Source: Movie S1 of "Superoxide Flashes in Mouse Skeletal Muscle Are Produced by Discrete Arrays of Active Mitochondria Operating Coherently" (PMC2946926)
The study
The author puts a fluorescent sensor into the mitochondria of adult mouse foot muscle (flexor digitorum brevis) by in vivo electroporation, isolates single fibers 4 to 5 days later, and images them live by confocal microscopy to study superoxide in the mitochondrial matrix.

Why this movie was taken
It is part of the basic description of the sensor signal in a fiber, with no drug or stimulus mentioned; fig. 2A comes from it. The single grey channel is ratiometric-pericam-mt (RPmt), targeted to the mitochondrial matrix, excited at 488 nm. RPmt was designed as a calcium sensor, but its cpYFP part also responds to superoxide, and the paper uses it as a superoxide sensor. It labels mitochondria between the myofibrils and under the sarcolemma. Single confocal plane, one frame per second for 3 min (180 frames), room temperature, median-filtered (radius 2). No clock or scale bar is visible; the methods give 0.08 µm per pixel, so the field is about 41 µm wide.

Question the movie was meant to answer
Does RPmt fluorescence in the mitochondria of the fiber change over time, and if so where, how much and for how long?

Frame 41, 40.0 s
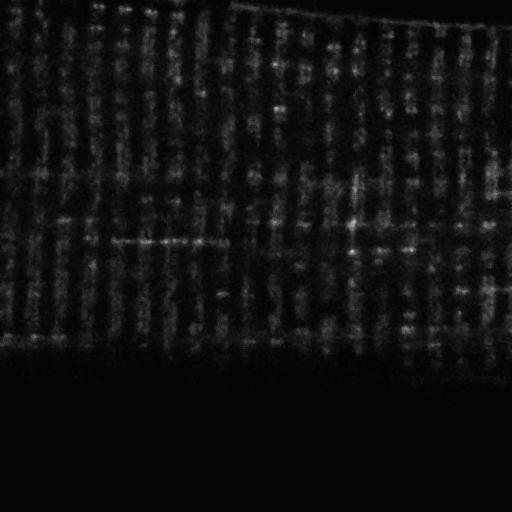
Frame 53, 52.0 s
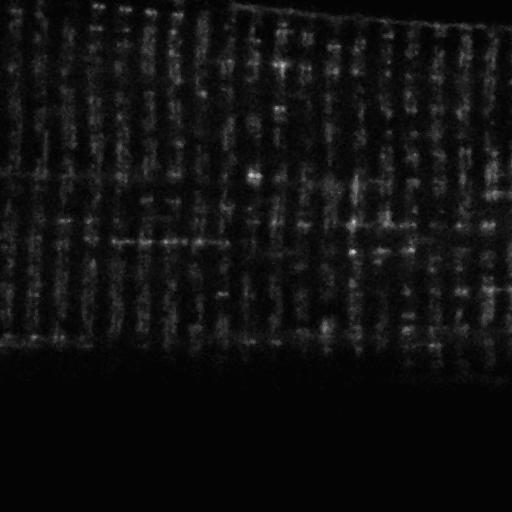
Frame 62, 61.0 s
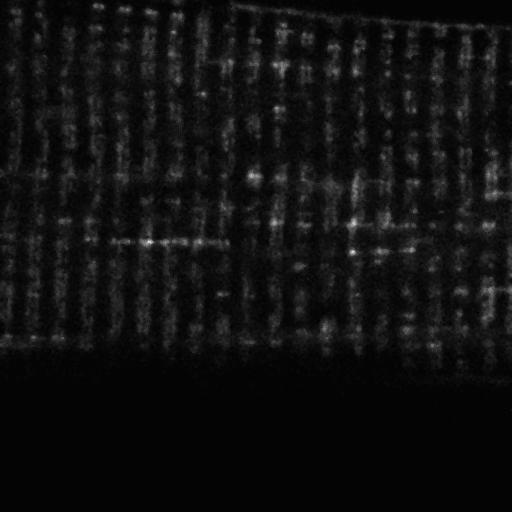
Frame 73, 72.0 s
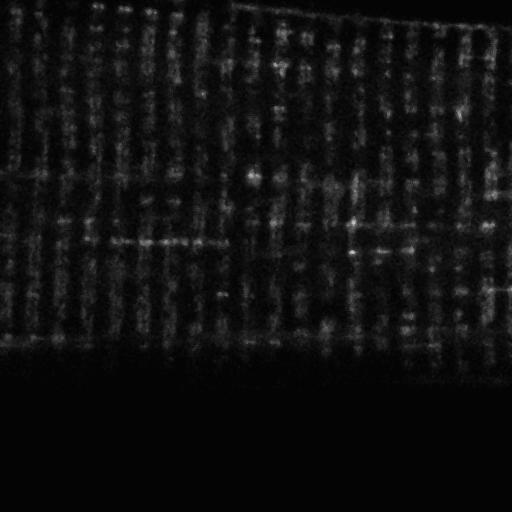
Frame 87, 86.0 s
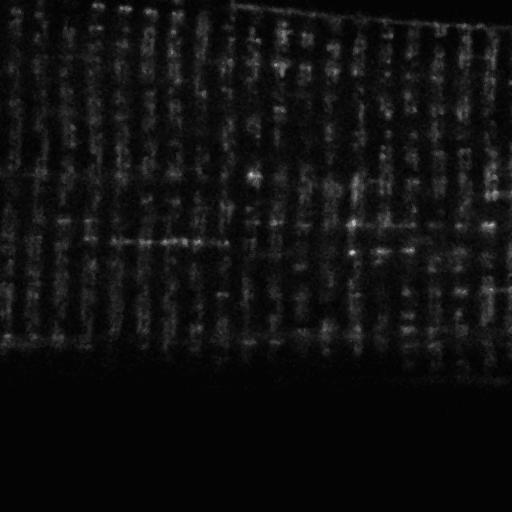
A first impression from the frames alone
One small mitochondrial group stays raised for over two minutes and moves between signal levels by steps. Seen: the group is dim at 40 s and peaks at about three times rest at 42-44 s. It declines to a raised level, loses about a third of its remaining rise within a second at 95 s, holds, surges again at 145 s without having recovered, and is still raised at 179 s. Adjacent bands stay quiet. Established: mitochondrial flashes are usually described as transients lasting seconds to tens of seconds. Inference: this matrix may have several metastable states, for example partial depolarisation or a sustained pH shift, or it may contain two or more units that recover separately. A single burst with slow decay does not predict a step down followed by a second surge.

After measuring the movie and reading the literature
A mitochondrial flash that does not fully end
In one resting mouse muscle fiber, 4 of 12 flashing mitochondrial units that could be followed stayed brighter than before for over 100 seconds, and 2 of those 4 also dropped abruptly partway and flashed again before recovering.

Mitochondria in a resting muscle fiber flash: a small connected group brightens within seconds and usually fades over about twenty. The first reader pointed to one group that seemed not to finish. The pixels bear this out, but nothing in this single-channel movie can test why, and there is no second movie.

The group, about 0.9 µm2, sits at 52 counts for 40 s, climbs to 143 by 44 s and settles near 95. Between 94 and 95 s it falls from 92 to 75, about six times the usual frame-to-frame variation. It drifts down to about 72, climbs to 80 and jumps to 103 at 145 s, is back to 86 a second later and ends near 73, still above rest. A free change-point search lands on 95 s, and smooth decay fits far worse than decay with a step and second transient. Neighbours, sharpness and position do not change at either moment.

The reader asked whether the two lobes act separately. At the step and the surge both move in the same frame, and the drop has the shape of the plateau. Between those moments the right lobe fades faster, and a small second spatial pattern exceeds the noise. One coupled unit is the simplest reading; stacked units are not excluded.

The idea of several metastable levels goes too far. There is one clean downward step, and the surge is a spike with a tail, better called a second flash on an unfinished first one.

Nor is the group alone. Of 12 units with a prior baseline and enough time to follow, 4 stayed raised for over 100 s. Two of those, this one and another at (109,276), also fell abruptly partway and flashed again before recovering. The other two faded without a step, and the remaining eight showed no comparable tail. These are bright sites in one fiber, so the counts are not a general rate.

The source paper covers most ingredients: coherent, repeated flashes, and depolarizations that may be square-shaped or never recover. One trace in fig 2A, from this movie, ends abruptly without comment. It does not describe the flash signal itself lingering, stepping partway down or refiring. Its analysis, with smoothing for detection, a ten-second minimum and a single-exponential decay, would tend to hide these. Later muscle studies, read at passages, give half-durations of about 8-18 s and repeat flashes.

This is a real, local event and a new case of a known kind. What holds the signal up, whether pH, superoxide, calcium or swelling, is untested. Membrane-potential and pH imaging of such units, in depth and in several fibers, would settle it.

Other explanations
1. Two or more units, possibly stacked in depth, that recover separately (about 20%). For: lobes decay at different rates and a small second spatial pattern exceeds noise. Against: step and surge fill the whole footprint in one frame, so a second unit would have to overlap almost exactly. A single plane cannot exclude it.
2. Focus, movement or illumination (under 3%). Against: checks. Drift of about 1 px was registered out; it could still affect the late level slightly.
3. One smooth decay plus noise (under 2%). Against: BIC 461 against 330, and about 6 SD at 95 s.
4. Swelling, lasting shape change or sensor calcium response (about 5%). Not excluded for the plateau: 488 nm only, where the sensor responds to calcium. Against calcium in flashes generally: Rhod-2 falls during them in the paper. Swelling does not readily predict a one-second step.

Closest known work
Nearest: PMC2946926 (source, opened). Same: coherent units, repeated flashes, square or non-recovering depolarizations. Left as new: the matrix sensor signal itself stays raised, steps partway down and refires, in 2 of 12 units of its own movie.
PMC5387329 (opened at passages): same muscle, mt-cpYFP, half-duration 14-18 s, up to three flashes at one site in 100 s after denervation; no partial step in passages read.
PMC5020656 (opened at passages): repetitive flashes of growing amplitude and precursor events on rising feet; not steps in recovery.
PMC5331265 (opened at passages): pH flashes of about 8 s; potential sometimes recovers later than pH, the reverse of a lingering matrix signal.
PMC3981180 (opened at passages): matrix alkalinization flashes, prolonged by extra buffering.
PMC4506073 (opened at passages): zebrafish muscle flash types split at half-times of 5 and 10 s.
PMC4589561 (opened at passages): mouse muscle, half-duration 7.65 s.
PMC8304904 (opened at passages): prolonged flash widths; no stepped example there.
PMC4244163 (opened at passages): photo-induced potential flicker in myotubes.
PMC8278022 (opened at passages): spontaneous depolarization and pH; nothing directly comparable.

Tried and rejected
Withdrawn from my first draft: that having all three features in one unit is unusual to this group; (109,276) has them too. Also corrected: (224,352) and (251,352) are one unit, not two sites (r > 0.8).
Rejected: focus, drift, dropped frames, bleaching, saturation; smooth decay.
Against my reading: lobes decay differently and a second spatial pattern exceeds noise; 8 of 12 units show no comparable long tail; 2 of 4 long-tailed units show no step; the surge does not lead to a held level.
The strict fall search found 3 events and 0 in a shuffled control but missed the 95 s step, so it gives no rate. A looser one found 8. The 30 sites are the brightest changes, so counts are not a random sample.

